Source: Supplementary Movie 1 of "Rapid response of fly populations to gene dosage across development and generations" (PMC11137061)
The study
The authors made Drosophila melanogaster carrying two extra copies of bicoid ("4xbcd"), a maternally supplied gene encoding a transcription factor used in early embryonic patterning. They mutagenised these flies, kept them as laboratory populations for many generations, and examined their embryos, ovaries and metabolism.

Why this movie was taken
It is part of the basic description of the starting material. It is light-sheet imaging of eGFP-tagged Bicoid in 4xbcd embryos, described as running throughout embryonic development. In the 4xbcd line the extra copies are an eGFP-Bicoid fusion transgene, so the grey signal is expected to report the tagged protein; some light may be autofluorescence, but the paper does not say. One view of one embryo, lying obliquely, in a single grey channel; 60 frames. Frame interval, total duration, scale, temperature, and whether frames are single planes or projections are not given. No clock, scale bar or labels are seen in the two frames checked, and which end is anterior is not marked.

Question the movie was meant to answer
Where in the embryo is the eGFP-Bicoid signal, and does its distribution or brightness change as the embryo develops?

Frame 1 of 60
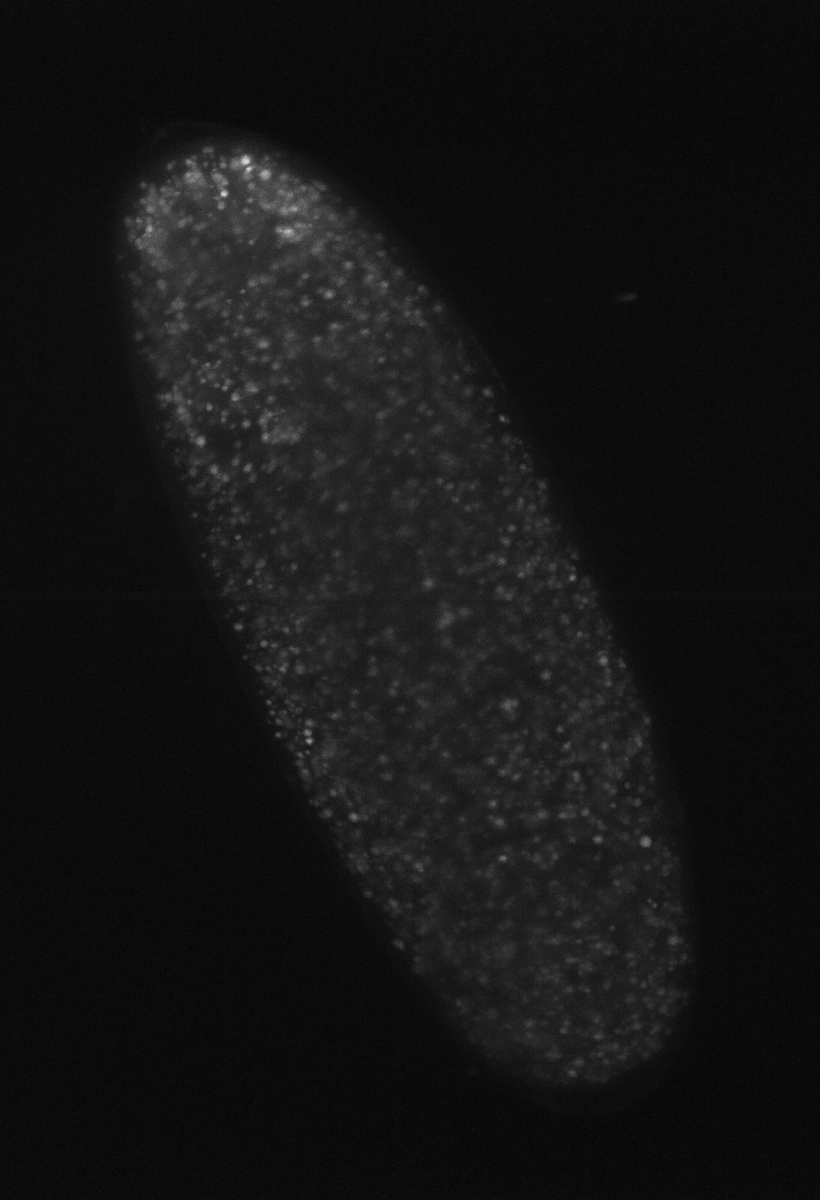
The embryo is most likely still an early syncytium, a single cytoplasm packed with yolk in which nuclei divide without membranes between them: no regular array of cortical nuclei, cell outlines or furrows is visible. Normally, bicoid mRNA laid down by the mother is held at the anterior pole and translated once the egg is activated. The protein spreads and is degraded, leaving a gradient along the head-to-tail axis. Bicoid enters nuclei and, with other maternal inputs, switches on genes such as hunchback at concentration-dependent positions. Extra bicoid copies raise the dose and, in other work, push head and thorax boundaries toward the tail; this movie asks where the tagged protein sits and how long it lasts.

Signal is already strongest in a cap of cortical cytoplasm at one pole, both as haze and as grains, and weakens toward the other. That fits newly made eGFP-Bicoid near its mRNA source, so this pole is probably anterior. The grains filling the rest of the embryo are more likely autofluorescent yolk or lipid-rich granules than nuclei, being small, uneven and irregularly scattered. The granular cluster behind the cap could be a yolk aggregate or cytoplasm around a deep nucleus; this frame cannot decide.

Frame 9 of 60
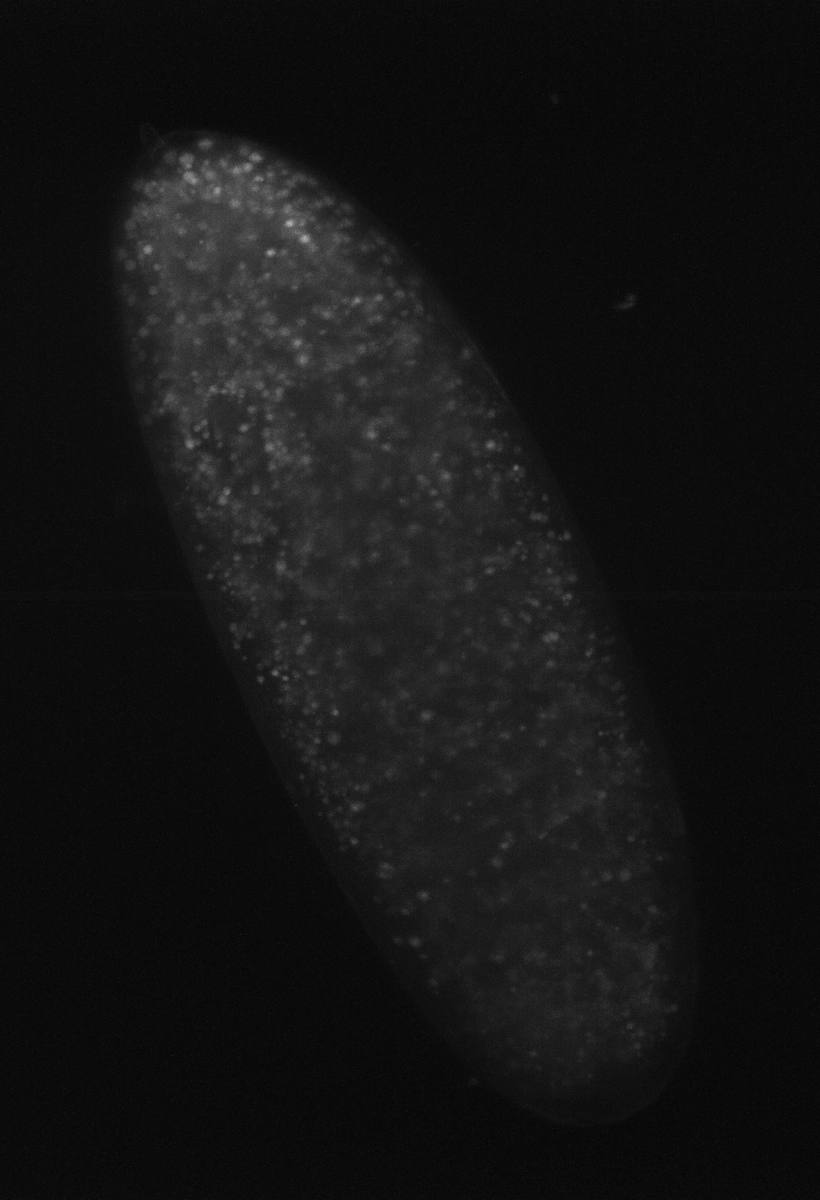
The embryo is building up eGFP-Bicoid in its anterior half while nuclei reach the anterior cortex, all still in one shared cytoplasm. The dim interior behind the polar cap fills gradually with diffuse signal, and by now this haze fades toward mid-embryo. That fits continued translation at the pole and maturation of eGFP, with protein carried back by diffusion and cytoplasmic mixing. The posterior half shows no such gain, which supports calling the cap anterior.

In frames 7-8 the clear cytoplasm under both anterior flanks is almost empty; at frame 9 faint, round, evenly spaced spots appear there. These are probably nuclei taking up Bicoid, either newly arrived at the cortex or just re-formed after a division. Posterior to them no nuclei can be recognised.

The coarser grains inside shift and regroup, and the cluster behind the cap loses its compact form, so it was probably a passing yolk arrangement. Grains also withdraw from the posterior pole and flanks, leaving a faint rim. This could be cytoplasm contracting from the vitelline membrane, as in other cleavage-stage embryos, or yolk-free cortex thickening. Posterior grains become sparser and dimmer, perhaps through yolk movement or a focus change.

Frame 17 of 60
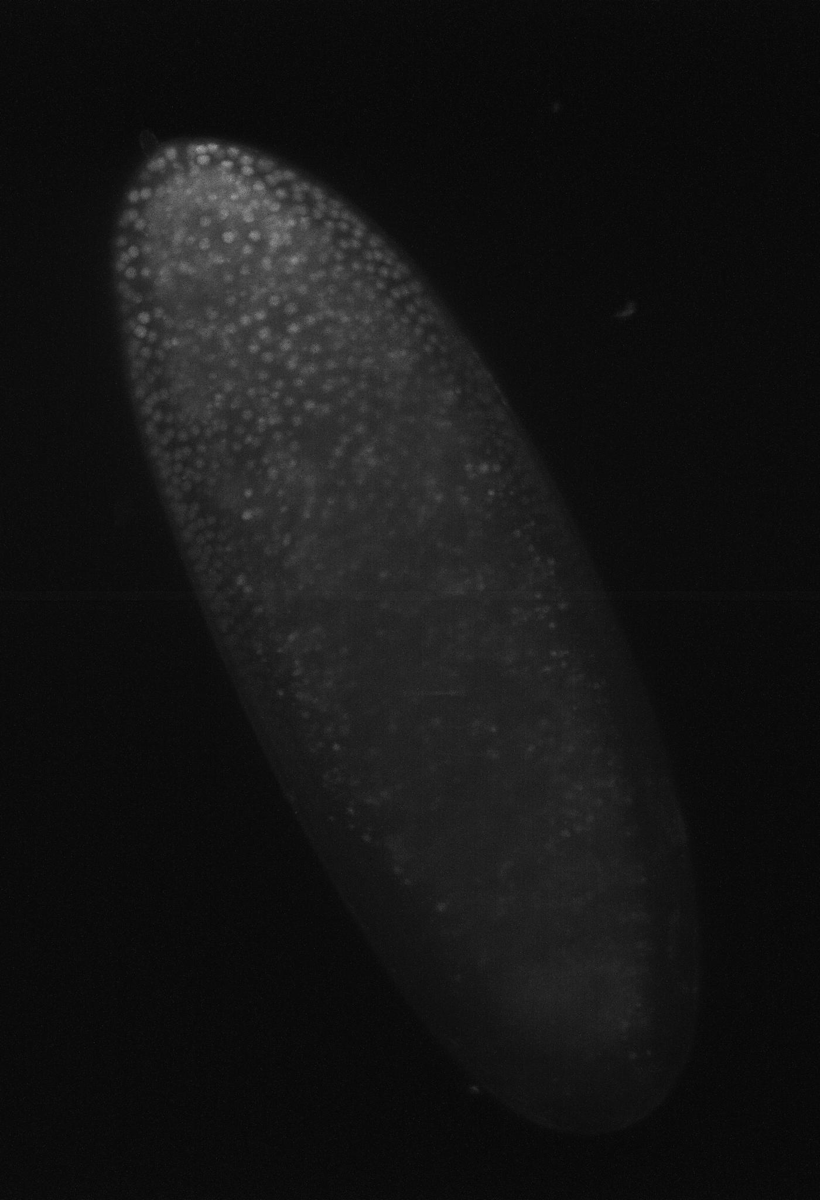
The embryo has become a syncytial blastoderm, and its cortical nuclei are importing and releasing eGFP-Bicoid in step with two divisions. The nuclei along the anterior flanks blur at frame 10 and are gone by 11, return as round, evenly spaced spots in frames 12-13, disappear together again in 14-15, and are back, smaller and more crowded, from 16. That fits two mitoses: when nuclear envelopes break down, Bicoid disperses into the cytoplasm, and daughter nuclei import it again once envelopes re-form. The empty rim becomes evenly hazy each time, so the protein is released rather than lost.

Nuclei are now brightest at the anterior pole and fade to undetectable around mid-embryo, confirming the anterior end and showing the gradient where a transcription factor acts. Nuclear concentration is what target genes such as hunchback would read, though their response is not visible here. Irregular grains thin out near the surface, consistent with a deepening yolk-free cortex. No cell membranes are visible yet.

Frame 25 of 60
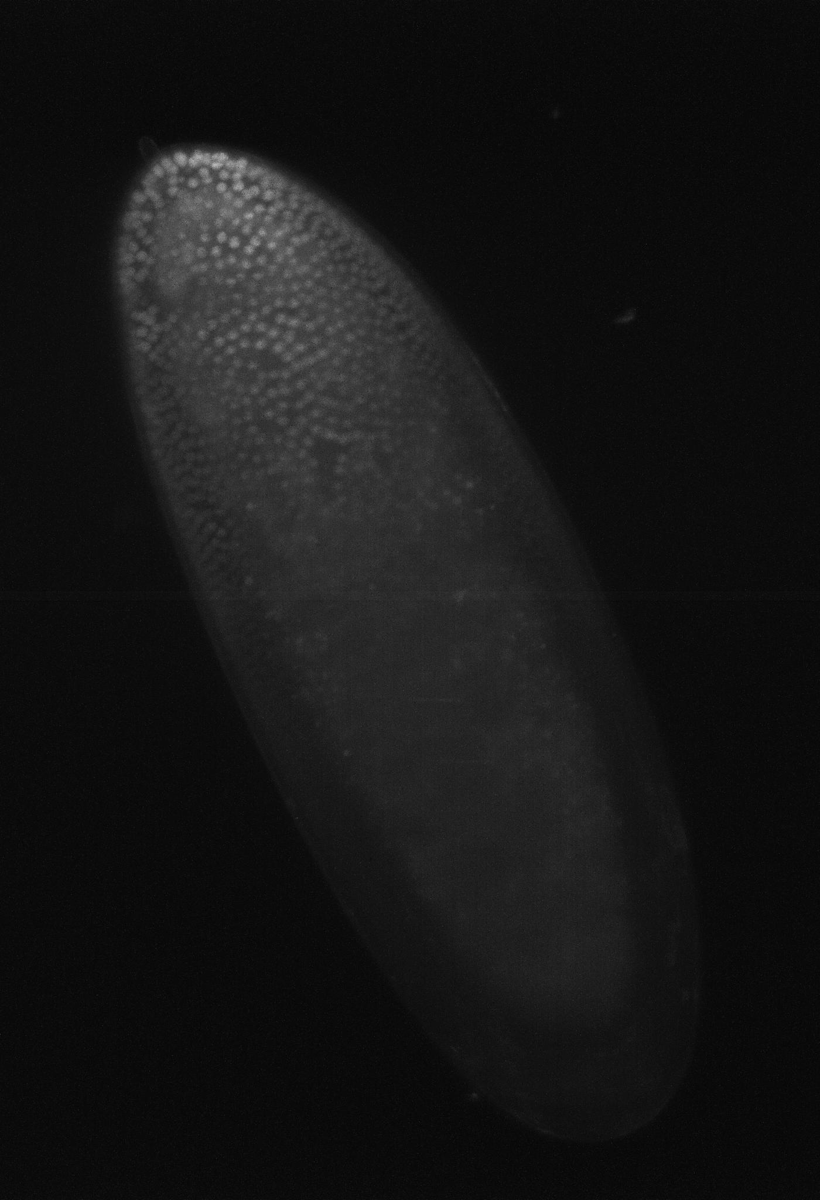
The embryo has completed another synchronous nuclear division, and the anterior daughter nuclei have reloaded with eGFP-Bicoid. Nuclear signal fades, lingers last at the anterior tip, then vanishes everywhere. It returns in smaller, more closely packed nuclei that swell over the next few frames, as expected when new envelopes re-form and import resumes. The late loss at the tip could be a mitotic wave, or simply brighter nuclei taking longer to fade.

The nuclear gradient is restored, strongest at the pole and undetectable by about mid-embryo, so Bicoid's positional information outlasts its release into the cytoplasm. Irregular grains stay visible while nuclei are empty, which supports yolk or lipid granules there. They have now mostly faded as the cortex clears.

Small gaps in the nuclear lattice may mark defective nuclei dropping inward, or uneven focus. This may be cycle 13 or 14; no further division would favour 14. Cellularization is not yet visible.

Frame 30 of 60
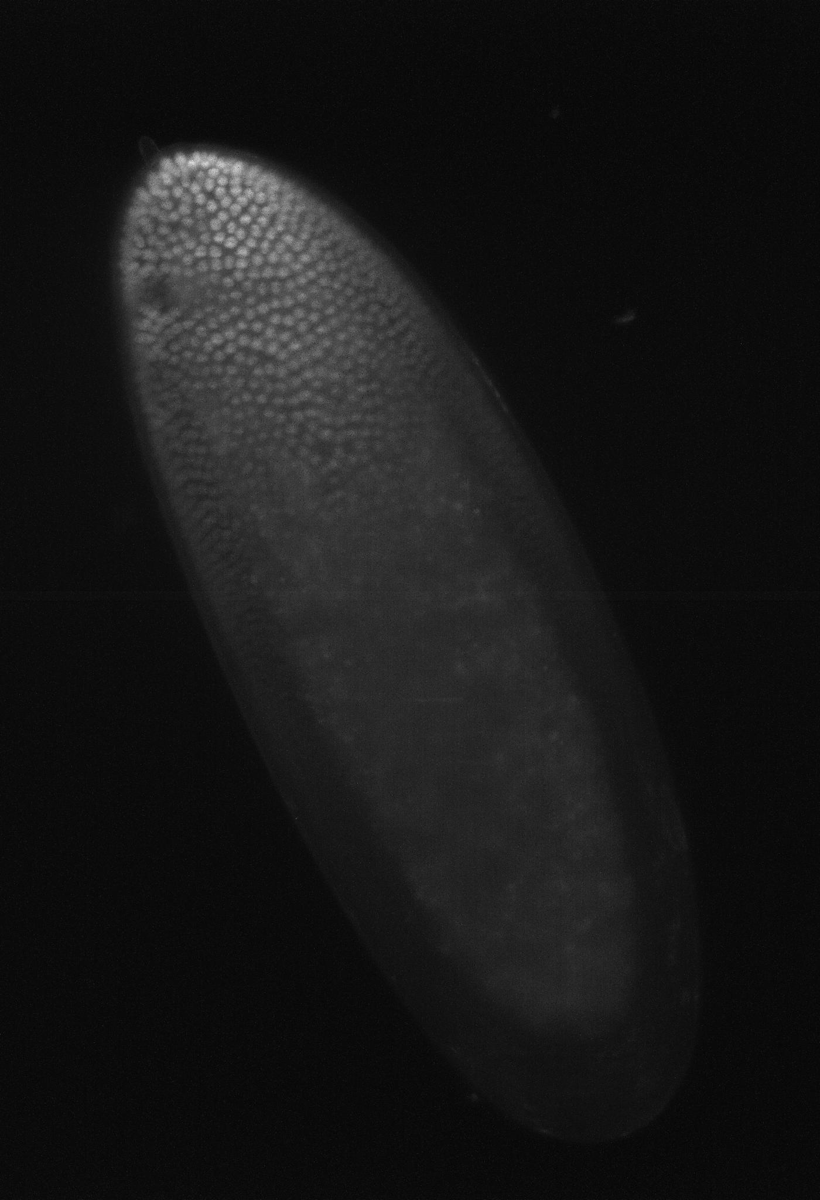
The embryo stays in interphase, and its anterior nuclei hold their imported eGFP-Bicoid while the nuclear layer becomes more continuous. No division interrupts this stretch, which leans toward the long cycle 14, though it is still too short to settle it. The hazy, nucleus-poor patch just behind the anterior pole fills progressively with bright nuclei, and the gap nearer mid-embryo narrows. These nuclei were probably outside the focal plane and came into it as they grew or lengthened inward, or as the cortex shifted, so most gaps I noted earlier need not be nuclear loss. One dark hole on the anterior flank persists and could be a real defect.

Anterior nuclei look brighter and more crowded, consistent with continued import, but the gradient's shape and its visible limit near mid-embryo barely change. Posteriorly, the dim yolky core gains a sharper edge against a darker periphery, probably because yolk-free cortical cytoplasm is deepening before cellularization. Furrows cannot be seen, and this marker does not label membranes.

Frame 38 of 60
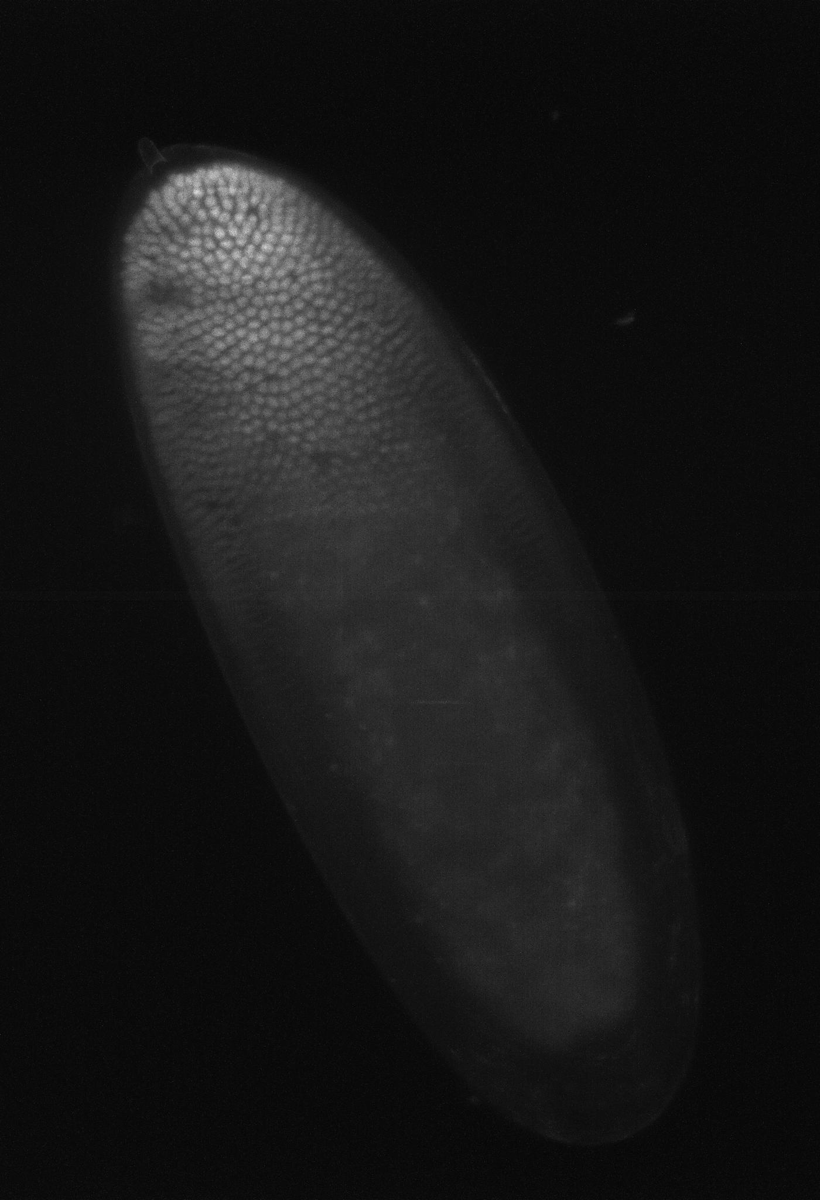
The embryo has almost certainly entered the long interphase of cycle 14. Its anterior nuclei stay loaded with eGFP-Bicoid and no division interrupts them, for more than twice the earlier gap between mitoses. They also change shape: the round, separated nuclei become larger in outline and tightly packed, and along the flanks, where they are seen from the side, they stretch into parallel streaks perpendicular to the surface. Microtubules drive this lengthening in other fly blastoderms as membranes grow in between nuclei. Cellularization is therefore probably under way, although no membrane is labelled. The dark flank patch persists.

Late in the interval the anterior pole draws back from the eggshell, opening a dark gap beneath a small projection, probably the micropyle. That would independently confirm the anterior end.

The posterior yolky core hardly narrows any more, so most of the yolk-free cortex was already in place. Nuclear Bicoid still fades near mid-embryo. It brightens slightly at the front and shows no loss yet, though other work finds that Bicoid synthesis drops sharply in cycle 14 (PMC6121778).

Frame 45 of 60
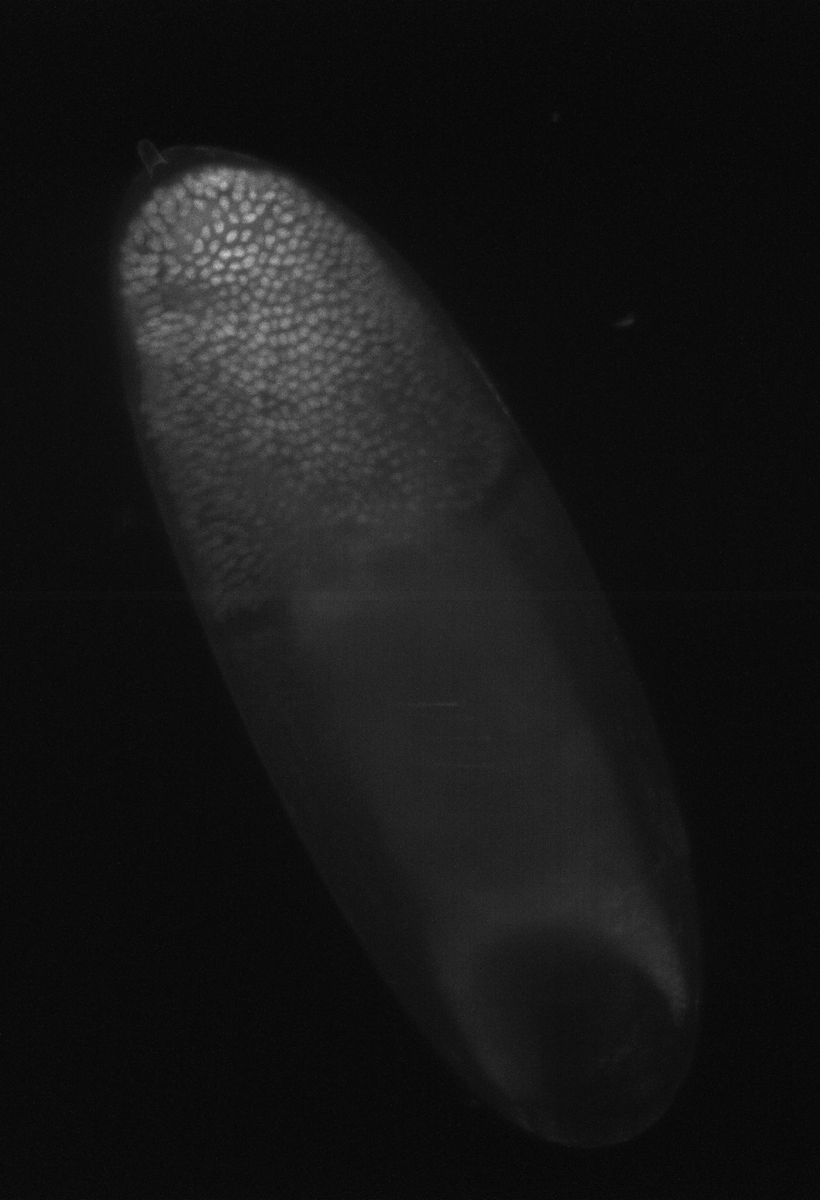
The embryo has begun gastrulating, so cellularization is presumably complete. Between frames 42 and 43, clefts appear on both flanks at the rear of the nuclear gradient, then deepen. They are almost certainly the cephalic furrow, which separates head from trunk and is positioned by even-skipped and buttonhead downstream of Bicoid. It lies about 38-41% of the way from the anterior end, against about 34% measured in wild type (PMC7332292), as expected with extra bicoid, though the view is oblique and there is no control.

At the same time, unlabelled posterior tissue starts to bulge against the yolk, moving its end from about 89% to 79% of embryo length by frame 45 and leaving a wedge along one flank. This is probably posterior midgut invagination with early germband extension.

Near the anterior pole, nuclei spread apart from frame 41 around a patch of diffuse signal, which then shrinks by frame 45 as equally large nuclei crowd back in. No smaller daughter nuclei appear in it, so tissue stretching or nuclei moving out of focus is likelier than mitosis; in other work, head mitotic domains start only after the furrow (PMC12527948). Labelled nuclei persist ahead of the furrow, but those near the front are roughly a tenth to a quarter dimmer than at frame 38, perhaps the start of Bicoid loss.

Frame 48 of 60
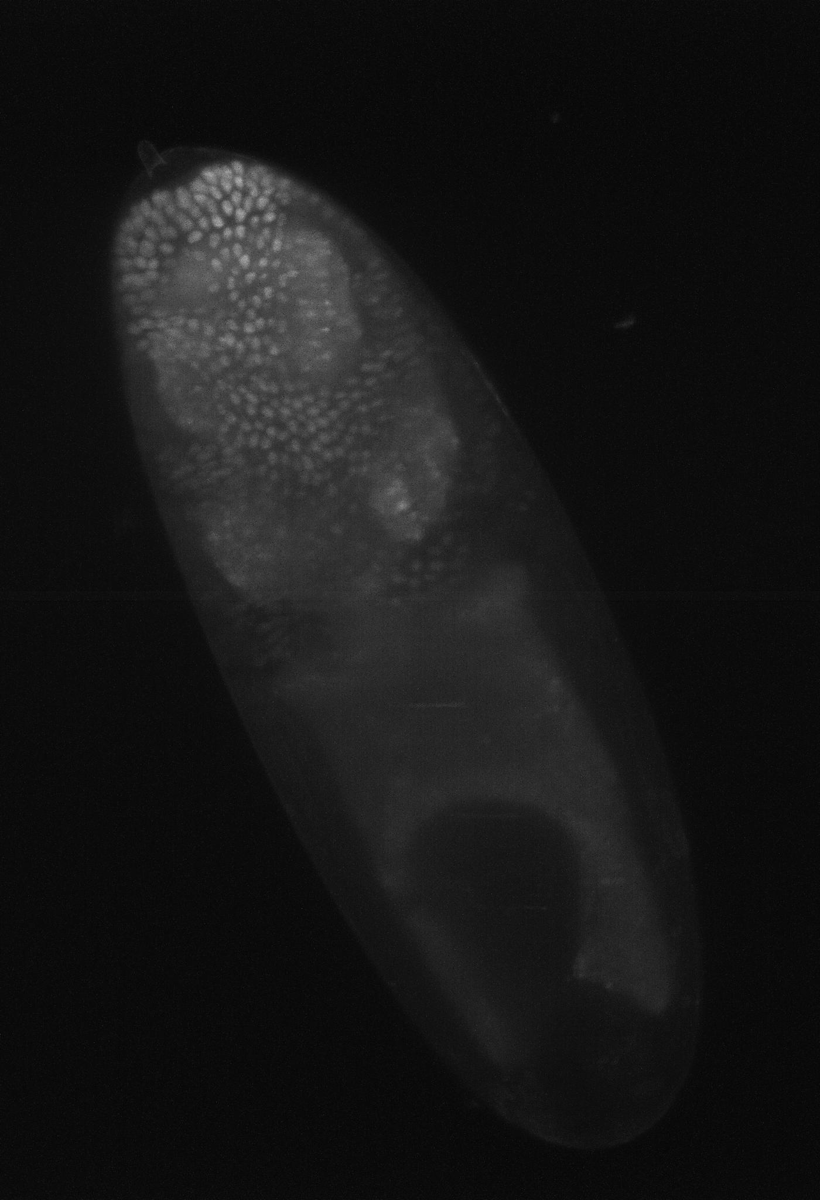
The embryo is gastrulating vigorously, and some head cells are emptying Bicoid from their nuclei. At the posterior, an unlabelled rounded mass pushes through the yolk toward the head by nearly 4% of embryo length per frame, leaving a granular yolk lobe along one flank. This fits the posterior midgut invaginating as the germband extends.

In the head, the continuous sheet of eGFP-Bicoid-filled nuclei breaks up in two ways. From frame 46 on, diffuse patches expand on both sides of a persistent strip of labelled nuclei. Several have granular texture and crisp outer edges like the posterior yolk, so they are probably yolk lobes reshaped by tissue movement. Outside them, in frames 47-48, nuclei along both flanks fade and leave smooth, dim zones without nuclei. Those zones look more like cycle 14 mitotic domains, whose cells would release Bicoid as they enter mitosis. The earlier gap near the pole, by contrast, has closed under large nuclei.

On both flanks, the labelled nuclei at the rear shift tailward, probably with the cephalic furrow. Nuclei stay brightest at the anterior pole, so some tagged Bicoid persists, while those farther back become sparser, through division, stretching or movement out of focus.

